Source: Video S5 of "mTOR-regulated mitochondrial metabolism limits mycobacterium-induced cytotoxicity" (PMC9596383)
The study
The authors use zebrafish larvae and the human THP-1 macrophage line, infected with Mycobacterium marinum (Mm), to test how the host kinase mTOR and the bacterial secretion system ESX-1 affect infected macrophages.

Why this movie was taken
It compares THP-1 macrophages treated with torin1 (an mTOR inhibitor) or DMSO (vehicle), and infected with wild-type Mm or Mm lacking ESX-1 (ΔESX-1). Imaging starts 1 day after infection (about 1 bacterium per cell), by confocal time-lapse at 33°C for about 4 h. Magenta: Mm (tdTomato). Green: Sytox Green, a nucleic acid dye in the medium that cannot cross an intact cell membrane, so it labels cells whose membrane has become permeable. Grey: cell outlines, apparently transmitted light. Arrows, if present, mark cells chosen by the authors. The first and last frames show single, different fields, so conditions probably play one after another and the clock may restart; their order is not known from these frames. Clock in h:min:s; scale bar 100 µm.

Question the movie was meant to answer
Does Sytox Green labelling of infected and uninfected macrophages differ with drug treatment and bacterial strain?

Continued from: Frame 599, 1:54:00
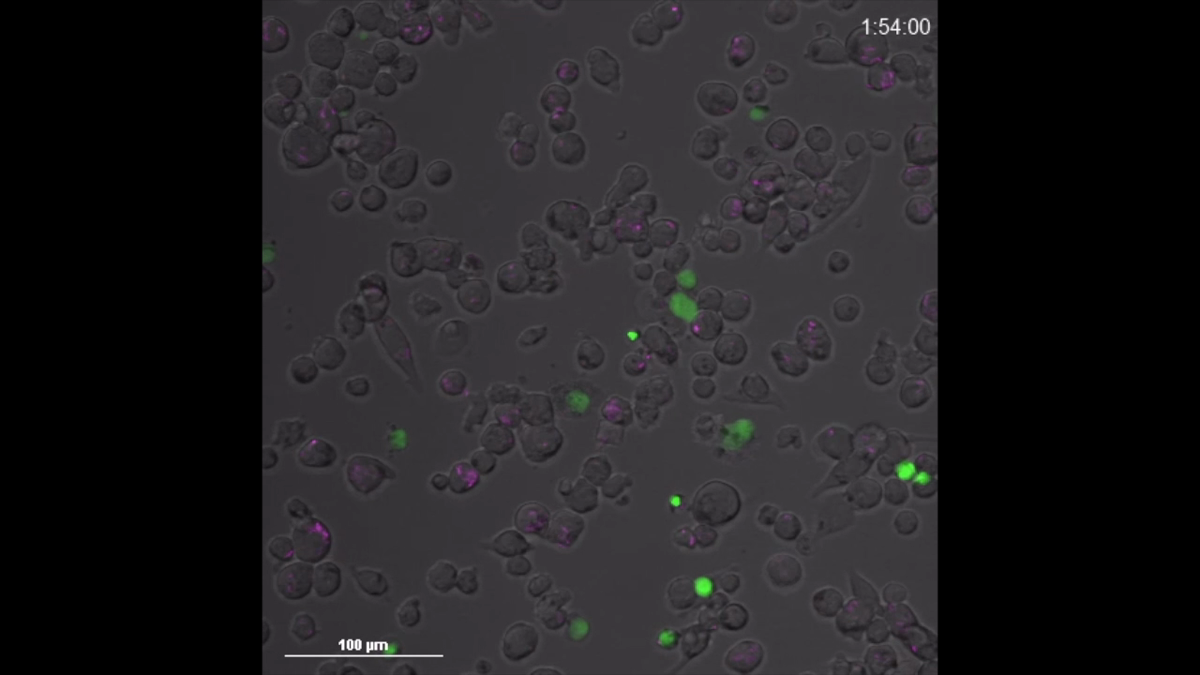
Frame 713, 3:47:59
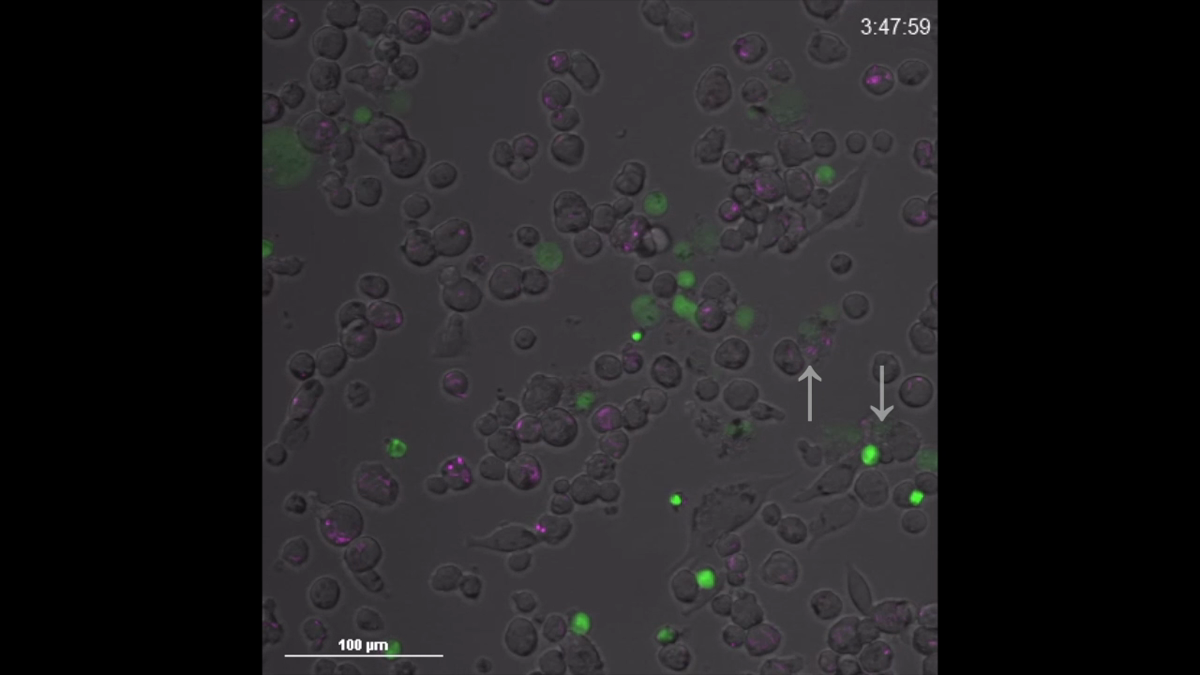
Macrophages also die with bacteria aboard when ESX-1 is missing, so ESX-1 is not strictly required for infected-cell death. At the field edge, a very large infected macrophage blurs at 2:12 and has burst by 2:18, leaving a ghost that slowly fills with dim Sytox from about 2:36, over roughly 30 µm. One arrowed infected cell is intact at 2:48 and misshapen by 3:06. By 3:24 it has fallen apart into debris with tdTomato bacteria scattered through it, and Sytox is only faint by 3:48. The other arrowed cell, weakly tdTomato-positive and touching a bright corpse, is intact at 3:24 and ruptured by 3:30. An infected, unmarked neighbour had already burst by 3:24; dye over both remains diffuse. About half of the ten or so cells dying here carried bacteria, which weakens my earlier link with cells lacking them.

Labelled sites rise from about fifteen to twenty-five, more than at the DMSO, wild-type endpoint. This field holds many more cells, though, so raw counts do not show a higher death rate. Many new bodies are dim and broad, probably swollen or dispersing chromatin, or out-of-focus nuclei.

The large rounded macrophage re-spreads with new processes and excludes dye, so its rounding was reversible.

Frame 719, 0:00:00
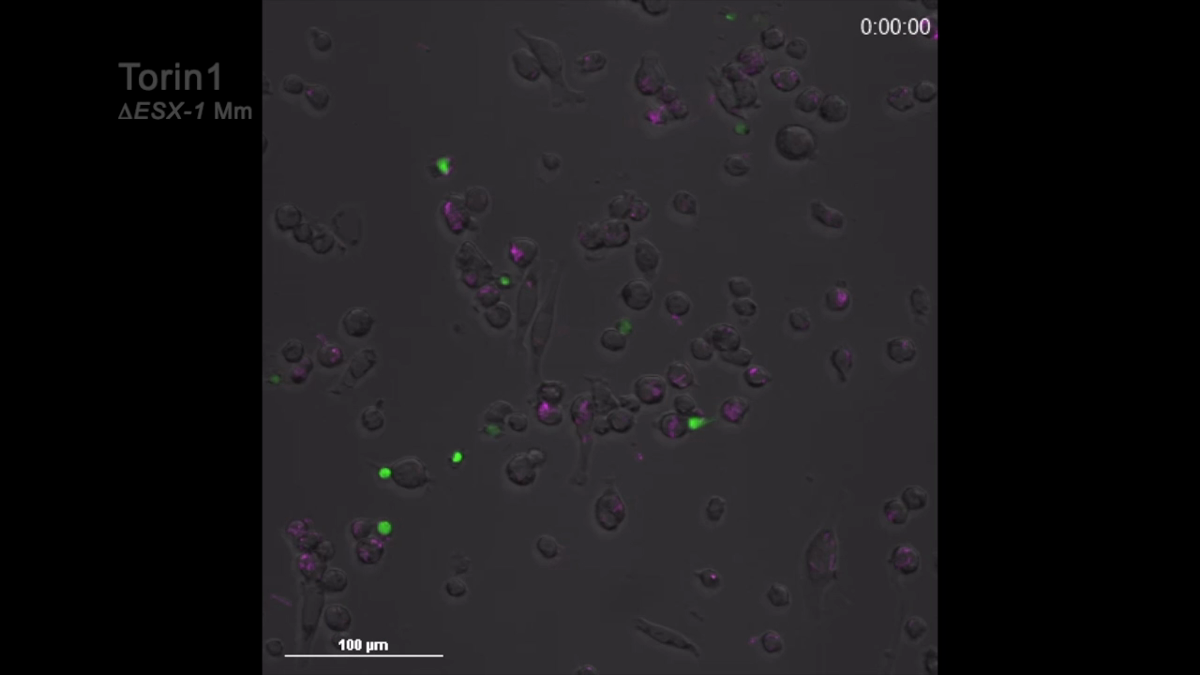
Macrophages with mTOR inhibited mostly remain intact when *M. marinum* lacks ESX-1. This new field, now identified as torin1 with ΔESX-1 Mm, starts with about eleven Sytox sites, several faint, against about twenty in the similarly sparse torin1, wild-type field. Torin1 toxicity alone therefore looks less likely to explain that excess. More probably, mTOR inhibition leaves macrophages vulnerable to damage that ESX-1 makes possible, though this is one baseline without a torin1-only control.

The survivors are again smaller and sparser than in DMSO: isolated round cells measure about 20 µm across, against about 23 µm in DMSO with the same strain. This fits an mTOR effect on cell size that does not need ESX-1. Sparseness without many corpses could also reflect detachment or corpses that have already faded, so cell loss is not ruled out.

Low infection is not the reason for survival: many dye-excluding macrophages carry conspicuous tdTomato clumps, and few bacteria lie between cells, as expected if most hosts have not ruptured.

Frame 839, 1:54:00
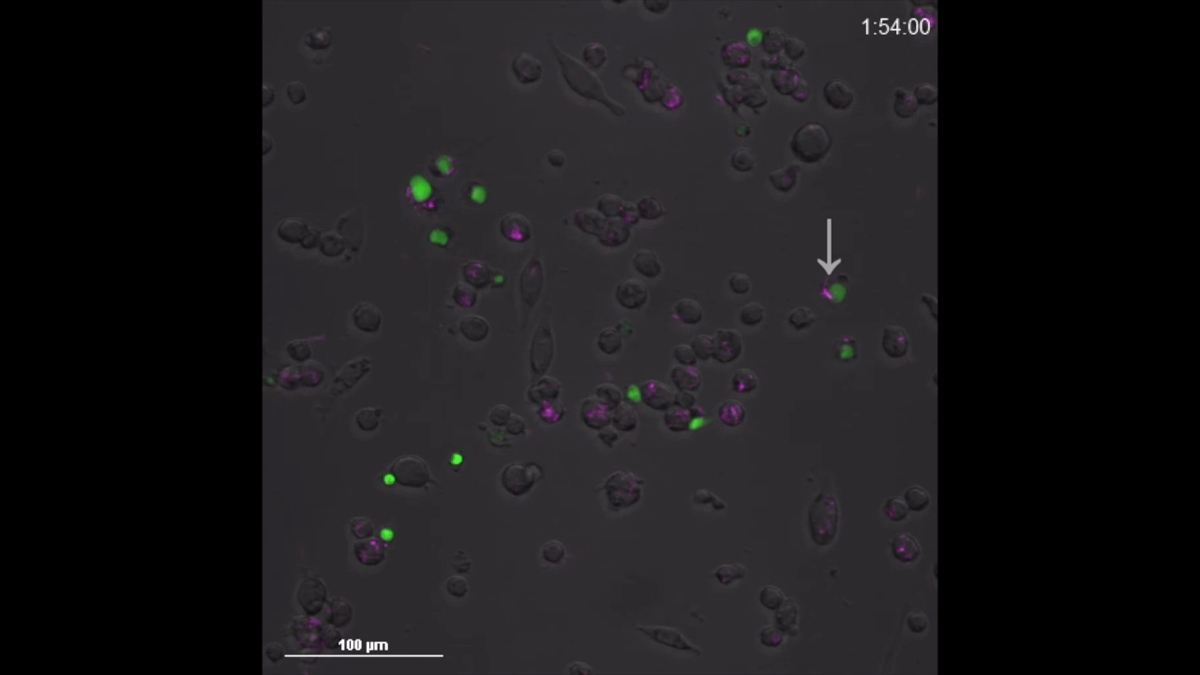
Macrophages with mTOR inhibited are also dying without ESX-1, including infected ones. The first arrowed cell carries abundant tdTomato bacteria and is intact at 0:42. At 0:48 its outline is gone and its nucleus faintly labelled, and it brightens sharply by 1:06, with bacteria still around it, so membrane failure exposes the nucleus without visibly removing the bacteria. The second arrowed cell, holding a dense bacterial clump, is intact at 1:36, collapses at 1:42 and labels by 1:48. A neighbour, also infected, collapsed earlier, at 1:24, and was already labelling by 1:30.

Deaths cluster beside an early corpse: a cell without obvious bacteria ruptures at 0:24 and labels by 0:30, then the infected cell, then another that collapses by 1:06 and labels from 1:12. Shared local damage is possible, but so is chance.

About six cells have died, yet labelled sites rise only from about eleven to fourteen because some early ones fade. Six deaths are about as many as in DMSO with wild-type Mm by this time, in a sparser field. This weakens my baseline inference that torin1-associated death needs ESX-1; ESX-1 may instead make it earlier or more frequent. Most infected macrophages still exclude dye.

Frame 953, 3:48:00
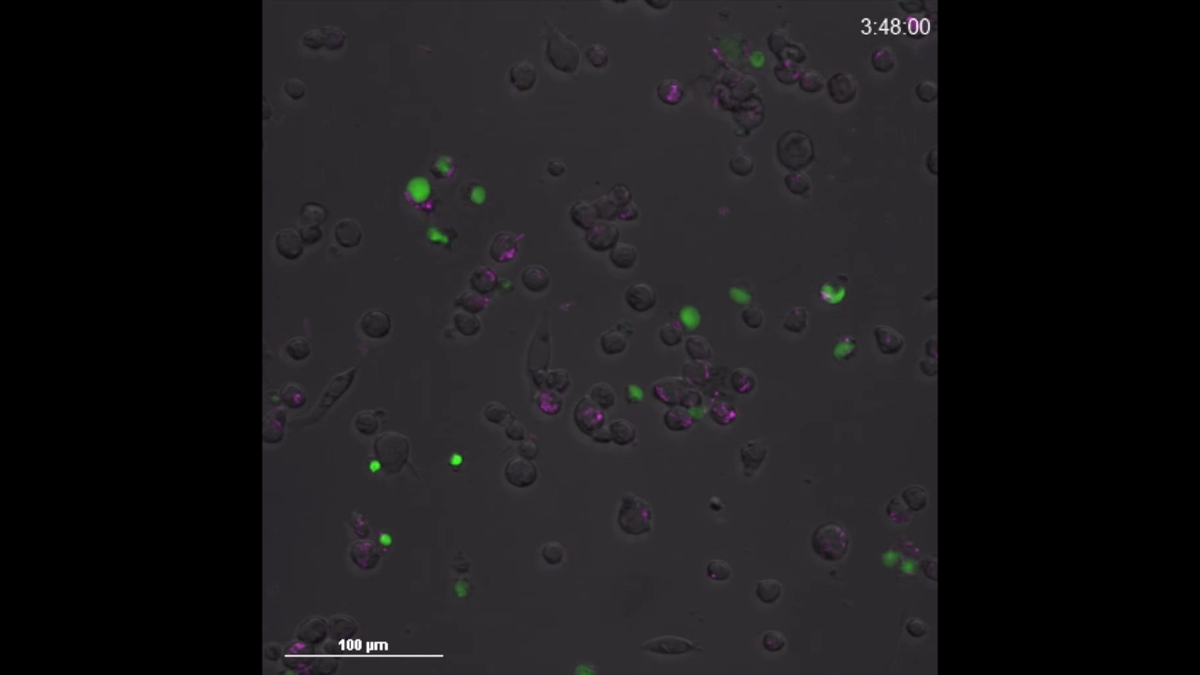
Macrophages under torin1 keep rupturing without ESX-1, both with and without visible bacteria. The arrowed infected cell is dye-negative but misshapen at 2:30 and has lost its outline by 2:36, with its tdTomato bacteria scattered. By 2:42 it shows two Sytox-labelled bodies, probably two nuclei or a fragmented one. Near the central cluster, a cell without clear bacteria is intact at 2:12, gone at 2:18 and labelled by 2:24; a neighbour with a bacterial clump at its edge collapses at 2:30 and labels by 2:36. Collapse therefore again precedes nuclear staining, as expected for lytic death. In the upper cluster, a rounded infected macrophage spills bacteria from 3:18 and diffuse dye appears over its remains by 3:42, so another infected cell has burst.

Labelled sites reach about twenty, against nearly thirty for torin1 with wild-type Mm. About thirteen cells died during imaging in each torin1 field, so ESX-1's apparent contribution under torin1 lies mainly in deaths before imaging, though these are single fields with fading corpses.

Most infected survivors still exclude dye, including the large spread macrophage, which has rounded up. Another macrophage keeps a bright corpse at its edge throughout as it moves, so they are probably attached, but uptake is not shown.

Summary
THP-1 macrophages take up *M. marinum* and either hold it inside an intact cell or lose plasma membrane integrity, which lets Sytox Green reach nuclear DNA. In all four fields, macrophages failed one at a time while most neighbours excluded dye. Many infected cells stayed intact for hours, then failed abruptly: the cell lost its outline and dropped its bacteria, and the nucleus usually labelled 6–12 min later, as expected for lytic death. The order looked the same with either drug and either strain.

With DMSO and wild-type Mm, labelled sites rose from a few at 0:00 to about fifteen at 3:48. With torin1 and wild-type Mm, a sparser field began near twenty and reached nearly thirty at 3:47:59. Without ESX-1, the crowded DMSO field rose from about nine to twenty-five, and the sparser torin1 field from about eleven to twenty. Some cells left two or three labelled bodies, and older corpses faded, so sites are not a count of deaths. TdTomato bacteria remained beside many corpses, so host death did not visibly eliminate them. Torin1-treated macrophages were smaller with either strain (isolated round cells about 19–20 µm across, against 21–23 µm with DMSO).

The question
The movie answers this partly. Sytox labelling was most prominent with torin1 and wild-type Mm, already at 0:00. Torin1 with ΔESX-1 Mm had fewer labelled sites at both ends, so mTOR inhibition probably sensitises macrophages to ESX-1-dependent damage, largely before imaging began. During imaging itself the conditions differed little: about fourteen (DMSO) and thirteen (torin1) cells died with wild-type Mm, and about eighteen (DMSO, the most crowded field) and thirteen (torin1) without ESX-1. With wild-type Mm about eight of the dying cells carried visible bacteria with either drug. ESX-1 is not strictly required: clearly infected cells died without it at 0:48, 1:24, 1:42 and 2:36 (torin1) and at 2:12–2:18 and 3:24 (DMSO), although early deaths in the DMSO, ΔESX-1 field mostly lacked obvious bacteria. Cells without visible bacteria died in every condition. The numbers of infected and uninfected cells at risk were not measured, so their death rates cannot be separated. Single fields, unequal density, fading corpses, out-of-focus bacteria and no uninfected torin1 control limit the comparison.

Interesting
1. Macrophages lost their outline one or two time points before nuclear Sytox appeared, in all four conditions. Membrane rupture may precede dye access to the nucleus, perhaps because the dye fills the nucleus slowly. Confidence is fairly high for the order, moderate for rupture as its cause. Faster imaging with a membrane marker, a mitochondrial potential dye and LDH release, with pyroptosis or necroptosis inhibitors, would test the mechanism.

2. Some deaths adjoined earlier corpses, as in torin1, wild-type at 3:18–3:30 and torin1, ΔESX-1 from 0:24 to 1:12. Released bacteria or toxic contents could harm neighbours; with *M. tuberculosis*, human macrophages that internalised dead infected cells mostly died within hours (PMC5319838). Here several of these neighbours were already infected, and clustering may be chance. Confidence is low. Spatial statistics across many fields, or laser-killing single infected and uninfected cells, would test this.

3. Living macrophages gather corpses. With torin1 and wild-type Mm, an infected macrophage extended a process and drew a corpse in over about 35 µm by 1:12, and another held one at its surface from start to end. Uptake could pass bacteria to new hosts. Confidence is high for capture, low to moderate for uptake and low for transfer. Three-dimensional imaging of differently labelled donor and recipient macrophages, with an engulfment inhibitor, would distinguish uptake from attachment.

